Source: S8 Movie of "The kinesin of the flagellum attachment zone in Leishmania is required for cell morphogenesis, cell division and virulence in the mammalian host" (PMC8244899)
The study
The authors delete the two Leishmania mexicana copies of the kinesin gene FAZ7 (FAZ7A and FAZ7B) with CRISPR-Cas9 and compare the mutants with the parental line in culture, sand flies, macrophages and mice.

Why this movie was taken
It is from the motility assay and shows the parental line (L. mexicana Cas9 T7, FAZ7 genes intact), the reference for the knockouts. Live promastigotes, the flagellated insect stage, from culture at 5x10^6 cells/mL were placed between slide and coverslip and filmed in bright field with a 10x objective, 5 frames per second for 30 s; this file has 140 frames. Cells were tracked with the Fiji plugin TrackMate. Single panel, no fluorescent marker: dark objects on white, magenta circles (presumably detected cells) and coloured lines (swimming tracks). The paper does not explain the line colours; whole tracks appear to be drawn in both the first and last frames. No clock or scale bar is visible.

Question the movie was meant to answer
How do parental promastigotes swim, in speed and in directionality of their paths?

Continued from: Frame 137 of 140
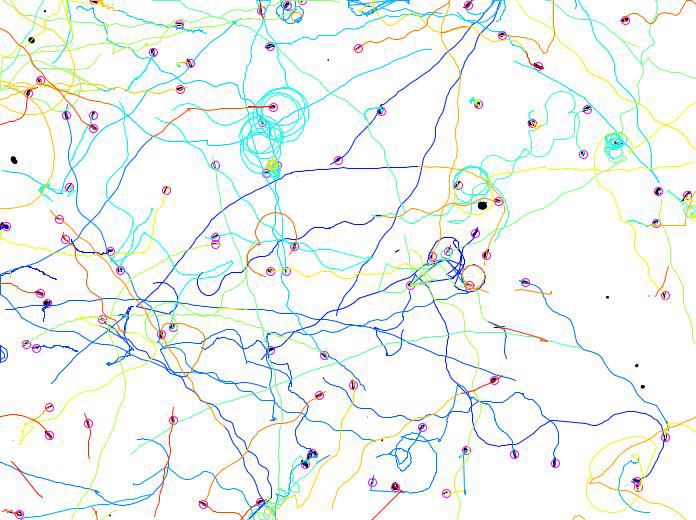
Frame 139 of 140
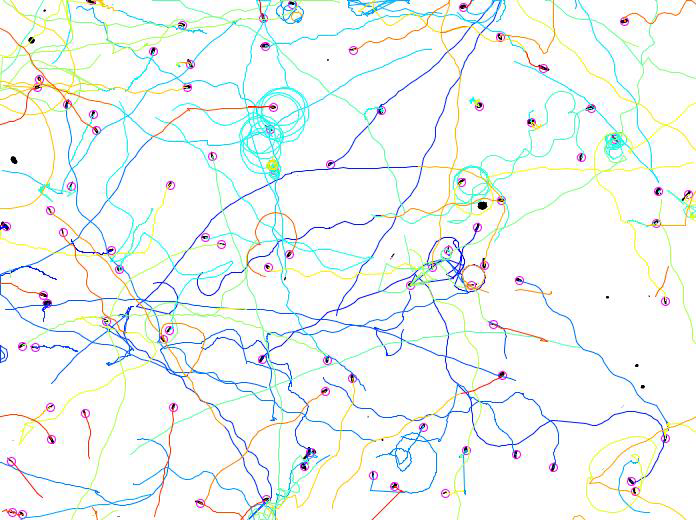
The head-on encounter left of centre resolves within 0.4 s. The two promastigotes draw apart along the line of approach, and a reversal is unlikely because these cells pull flagellum first, so they most likely passed each other and kept beating. The overlapping pair at lower right also separate, so these encounters show no lasting adhesion. The pair below and beyond the clump still moves as one body, the clear exception. At upper left, a swimmer closes on a nearly stationary cell, too late to judge the outcome.

The upper circler rounds the near underside of its loop through about one-fifteenth of a lap, keeping its 6 s pace. The straight swimmer that stopped inside the same loop stays put. That contrast fits cell-specific thrust and steering, not swirling fluid.

The runner that had paused above and left of the clump keeps its heading. Across the movie, FAZ7-intact cells run, turn, circle and pause, so the mutants need comparing by distributions of speed and directionality, allowing for tracks shortened by detection gaps.

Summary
*Leishmania* promastigotes swim flagellum first. In other work, symmetrical tip-to-base waves pull the cell forward, while asymmetric base-to-tip beats reorient it [PMC7595685]. This movie shows only the outcomes, because the beat is unresolved.

From 0 to 5.4 s, some cells made long runs, one swept through a U-turn, others paused, and several hardly moved. Circling was already under way: one cell in the overlapping loops circled from the start and a neighbour joined in the same sense at about 4 to 5 s. Both continued to the end, with laps of about 5 to 6 s, while a cell beside the dark clump turned the opposite way. Around 12 s, one runner stopped within about 0.8 s as another cell sped up.

From about 19 to 22 s, two runners slowed beside the opposite-sense circler. One cell then continued round the clump in the circler's sense; the other two stayed in contact and were moving as one body at 27.6 s. The upper circler stalled for about 1 s near 22 s, then finished that lap on a narrower loop, still in about 6 s. Most other close encounters ended in separation. Nearby cells moved independently throughout, so self-propulsion explains the motion better than bulk flow.

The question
The movie answers this partly. Parental promastigotes vary widely in both properties. Fast runners cover roughly three to three and a half body lengths per second, actively swimming cells typically about two, and about a third of 4 s track segments show almost no progress. Swimming paths are mostly directional: the typical displacement is about 0.9 of the path length over 4 s. They include long, gently curved runs (frames 1–19), sustained circles (from frame 1 in one cell) and abrupt redirections (66–75). Curving paths with occasional turns are also reported for wild-type *L. mexicana* [PMC6615630]. Circlers can keep pace with straight runners (28–38), so directionality is not simply a readout of speed.

The movie gives no absolute speed, lacking a scale bar. Detection gaps (97, 104) and crowding (104–121) can break or mix tracks. Measured the same way, the companion FAZ7B null-mutant movie has slower swimmers (about 1.6 body lengths per second) with less direct paths (about 0.7) and more near-stationary segments. That agrees with a motility defect, but it is one field per line. Loss of another FAZ protein, FAZ5, also impairs directional swimming [PMC6442623].

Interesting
1. Circling outlasts changes in thrust. The tight circler slowed by about a fifth at a similar radius (frames 58–89), and the upper circler resumed its turning sense after a stall (107–121). Body or flagellar curvature, or nearby glass, could set the path. I am confident of circling, but not of its cause. High-speed imaging at different depths, including deeper chambers, could separate waveform bias from surface effects.

2. Runners sometimes slow beside other cells, then recover full pace (frames 121–137), but one pair stayed together for about 7 s (103–139). Touch, entangled flagella, hydrodynamic interaction or a coincidental beat change could explain this. The recovery and the lasting pair are clear, but a contact response is speculative. Compare pause rates near and far from neighbours, including at low density, while filming the flagella.

3. About half a dozen detected objects stay within two body lengths throughout (frames 1–139), unlike swimmers that pause and restart. They may be attached to glass, dividing, poorly motile or, in a case or two, debris. Persistence is fairly certain, but their state is unknown. Phase contrast with a viability dye, DNA and flagellar labels, and non-adhesive coverslips would help distinguish these.

